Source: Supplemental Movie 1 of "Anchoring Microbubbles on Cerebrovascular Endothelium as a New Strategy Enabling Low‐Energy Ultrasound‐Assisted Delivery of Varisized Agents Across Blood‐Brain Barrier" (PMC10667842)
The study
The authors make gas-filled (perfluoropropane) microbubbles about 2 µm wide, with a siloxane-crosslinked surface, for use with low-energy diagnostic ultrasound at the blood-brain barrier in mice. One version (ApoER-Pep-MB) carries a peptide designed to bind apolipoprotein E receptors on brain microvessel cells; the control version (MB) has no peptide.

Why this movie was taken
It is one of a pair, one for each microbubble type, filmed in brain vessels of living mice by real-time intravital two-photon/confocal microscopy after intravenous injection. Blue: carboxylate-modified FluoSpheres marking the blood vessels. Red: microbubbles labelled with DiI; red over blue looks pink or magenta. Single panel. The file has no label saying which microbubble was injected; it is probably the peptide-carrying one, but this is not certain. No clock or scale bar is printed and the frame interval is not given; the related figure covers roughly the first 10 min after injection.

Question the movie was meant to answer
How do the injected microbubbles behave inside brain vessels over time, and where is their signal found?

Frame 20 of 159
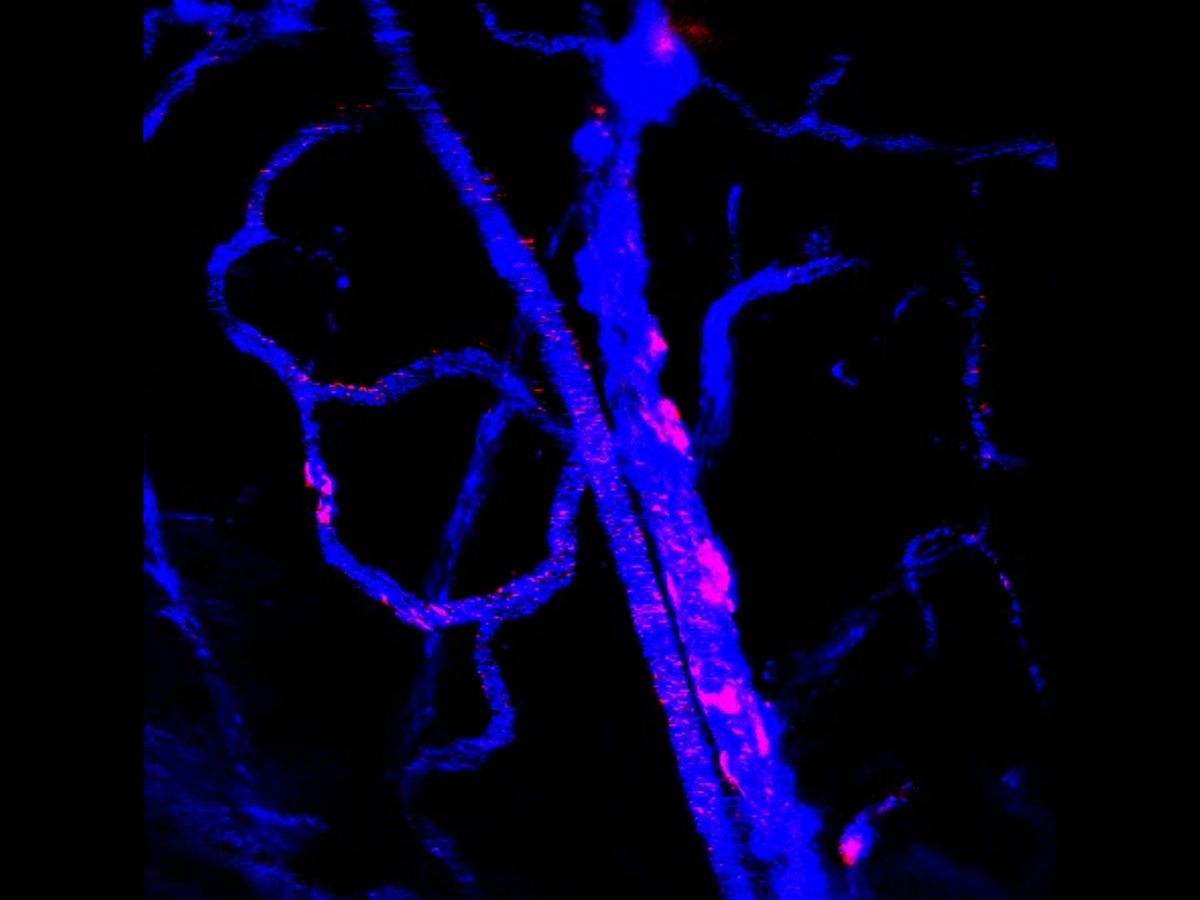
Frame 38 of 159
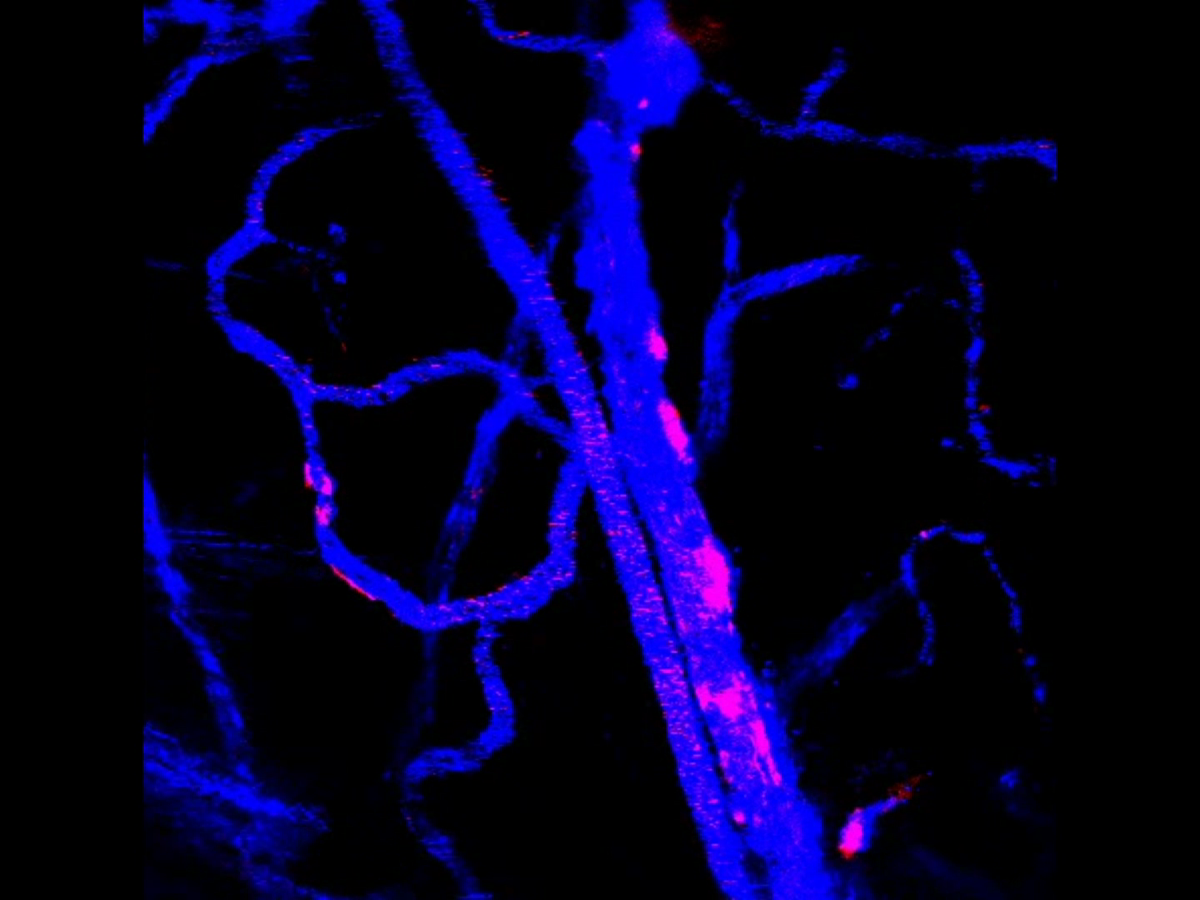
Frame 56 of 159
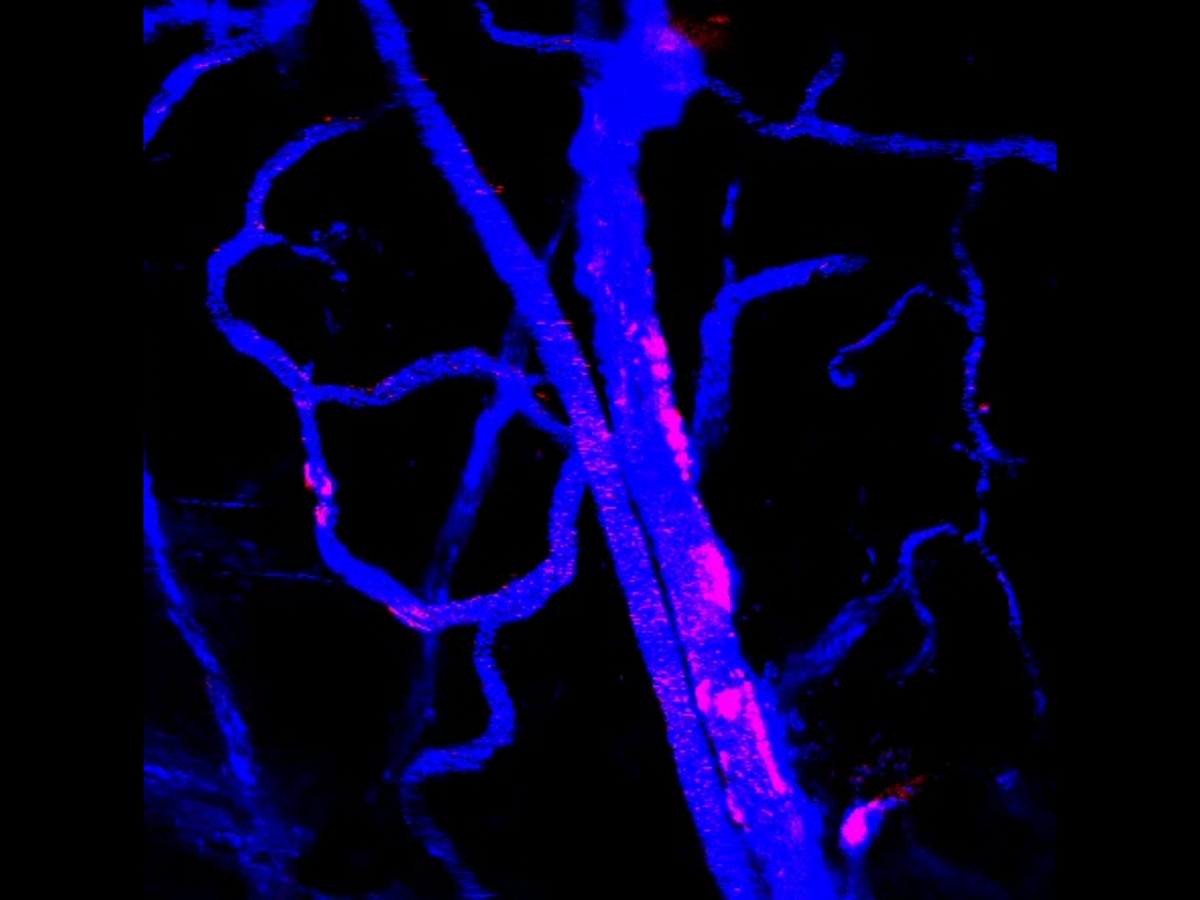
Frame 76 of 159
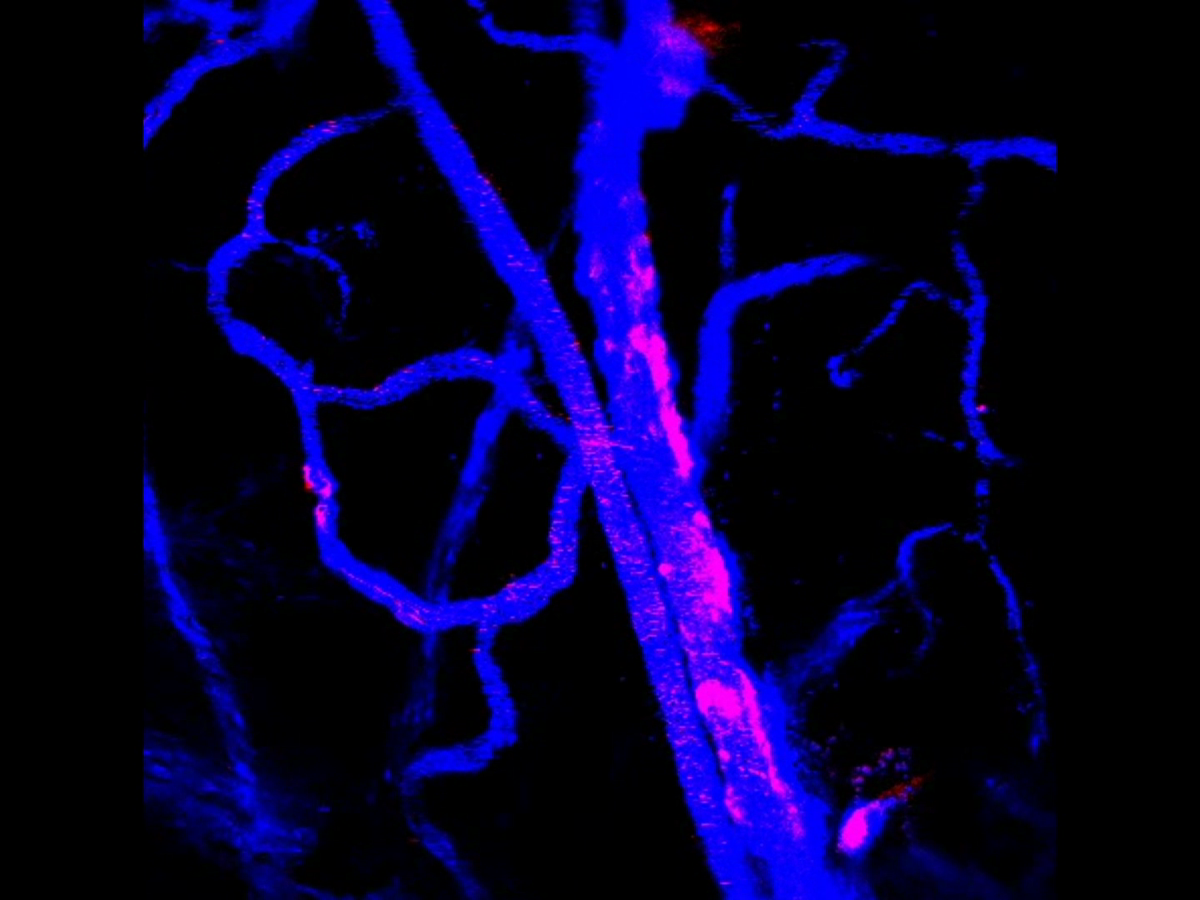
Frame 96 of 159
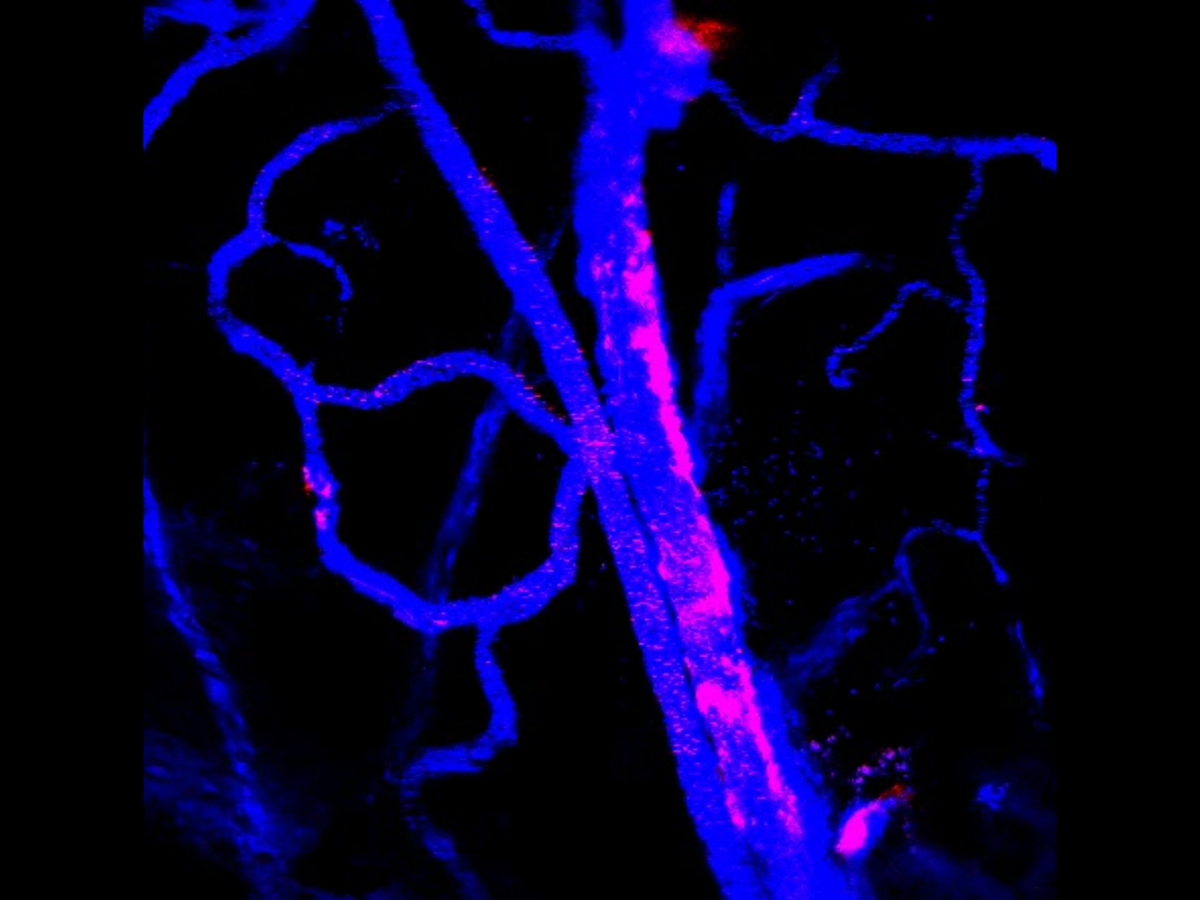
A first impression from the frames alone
DiI-labelled material is retained on a venule wall and extends along it until separate deposits join, while the adjacent arteriole stays clear. Seen: separate stationary deposits become a beaded row by 54-56, are bridged at 92, thicken at 111 and 129, and join the patches above at 147. Spots also build into a strip on the opposite margin. The parallel arteriole carries changing DiI dashes throughout but forms no deposit. Known: leukocytes generally adhere in venules, and low shear favours bond formation. Inference: new material may catch preferentially beside held material, either bubble on bubble or on leukocytes, so spreading would not need receptor density alone. Receptor binding, slow flow and leukocyte capture remain open.

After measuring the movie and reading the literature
Bubble dye lines one broad brain vessel
In one movie of a living mouse brain, dye from injected microbubbles builds up on both walls of the broadest vessel over about ten minutes while the sampled stretch of the vessel beside it holds none, but whether deposits seed one another, or whether slow flow or receptor binding explains it, cannot be told.

What cannot be tested comes first. This is one broad vessel in one peptide-bubble movie. There is no receptor blockade, scrambled peptide, flow measurement, cell label or depth stack, so cause is not shown.

What is seen is solid. DiI-labelled material held on the broad vessel grows in 8 of 8 block-to-block steps, from 3,080 to 19,068 pixels, while the sampled stretch of the parallel vessel holds none in 9 of 9 blocks. Passing red in that neighbour stays level and drift is about two pixels or less. Both margins of the broad vessel fill. One spot in a thin loop vessel is also held throughout, so retention is not exclusive.

Two corrections apply. Deposits exist from the first frames. And the dated joining events coincide with discontinuities in the file: eight of 158 transitions carry 68% of the gain. Encoder refresh and joined clips remain possible, so the joining times are unreliable though the growth is real.

Does new material catch beside old? The evidence is split. Of 65 new clusters, 48 touch older deposit and 17 start detached. In simulations matched to each margin, the right margin (27/36) shows no excess over independent arrival. The left (21/29) does at small blob widths, though not at larger ones. A dominant edge preference fits neither. Moderate seeding or uneven wall sites could explain the left. My earlier pooled simulation, which suggested no excess, was not matched and is withdrawn.

Why this vessel? In its upper part, moving objects span many scan lines in 9 of 9 blocks, unlike the control vein, suggesting slower flow or larger objects. The sign is weak or absent in the middle of the vessel, where deposits also form nearby. Blue spots outside the vessel are evident to the eye after deposition has begun and their count is not monotonic, so leak is not shown to cause it. The bare-bubble movie shows no comparable build-up (0 of 1) and peptide bubbles bind cultured brain endothelial cells better (Fig. S6); both favour a peptide contribution, though flow is unmatched.

The source paper already identifies, marks and plots this accumulation (Figs 2g and S7), but the passages read do not discuss vessel type or flow; it says the receptors are not on veins. The nearest independent result is PMC8257611: targeted liposomes attach to brain venules and capillaries, not arterioles. What remains is a possible micron-bubble case in one vessel, and a caution that targeting was illustrated with unmatched vessels.

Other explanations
1. Peptide-receptor adhesion alone with vessel-type preference (about 25%). For: 0 of 1 bare-bubble movies shows build-up; Fig. S6; targeted liposomes attach to venules, not arterioles (PMC8257611). Against: flow unmatched; capillary-sized vessels, the strongest binders in that paper, visibly hold little here.

2. Held material recruiting new material beside it, as the main cause (about 12%). For: left margin 21/29 fits roughly 25-50% edge bias in simulation. Against: right margin 27/36 shows no excess; dominant bias fits neither margin; uneven wall sites would also cluster arrests.

3. Capture on adherent leukocytes or platelets as the main cause (about 8%). For: lumpy early outline; venular adhesion is established (PMC5438556). Against: no label; late lining looks continuous rather than cell-shaped.

4. Drift, focus, gain or saturation producing the build-up (under 5%). Against: parallel-vessel red is flat and drift small. Timing steps are a file artefact.

5. DiI transfer to endothelium without intact bubbles: compatible with 1 or the best account; indistinguishable here.

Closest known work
PMC10667842 (source; opened): same deposit, marked and plotted. Left over: the adjacent-vessel contrast, both-margin filling, and the contact count.

PMC8257611 (Kucharz 2021; opened), nearest independent result: two-photon imaging in mouse brain; transferrin-receptor liposomes attach patchily to pial, ascending and post-capillary venules and capillaries, not arterioles. Same: probable venous, not arteriolar, retention. Differs: nanoparticles, another receptor, 2 h, capillaries strongest and pial venules slowest. What is new here is only a possible micron-bubble case, in one vessel.

PMC5438556 (opened): leukocyte adhesion restricted to venules, attributed to endothelium rather than haemodynamics; different particle and tissues.

PMC7778596 (abstract snippet only): leukocyte response after focused ultrasound with microbubbles; no ultrasound in our movie as far as the Methods state.

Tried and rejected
- First permutation test favoured contact-led growth (null touch right 8.8 vs 27 observed, left 4.7 vs 21; p<0.001 both); it ignored blob width. 
- My pooled simulations (independent 0.74-0.83) suggested no excess at all. They were not matched to each margin's coverage; the matched version finds a left-margin excess, so I withdraw the claim that spreading is refuted. 
- First flow measure included held pixels and frames 1-19 only; the masked all-block version narrows slow flow to the upper vessel. 
- Blue-spot counts did not give a clean leak time course; moving spots defeat the median. 
- A misplaced loop-vessel box was corrected. 
- Encoder refresh versus joined clips was not resolved. 
- Searches on bubble-on-bubble capture, venular bubble retention and bead adhesion gave no direct match; absence from title/abstract search is weak evidence.

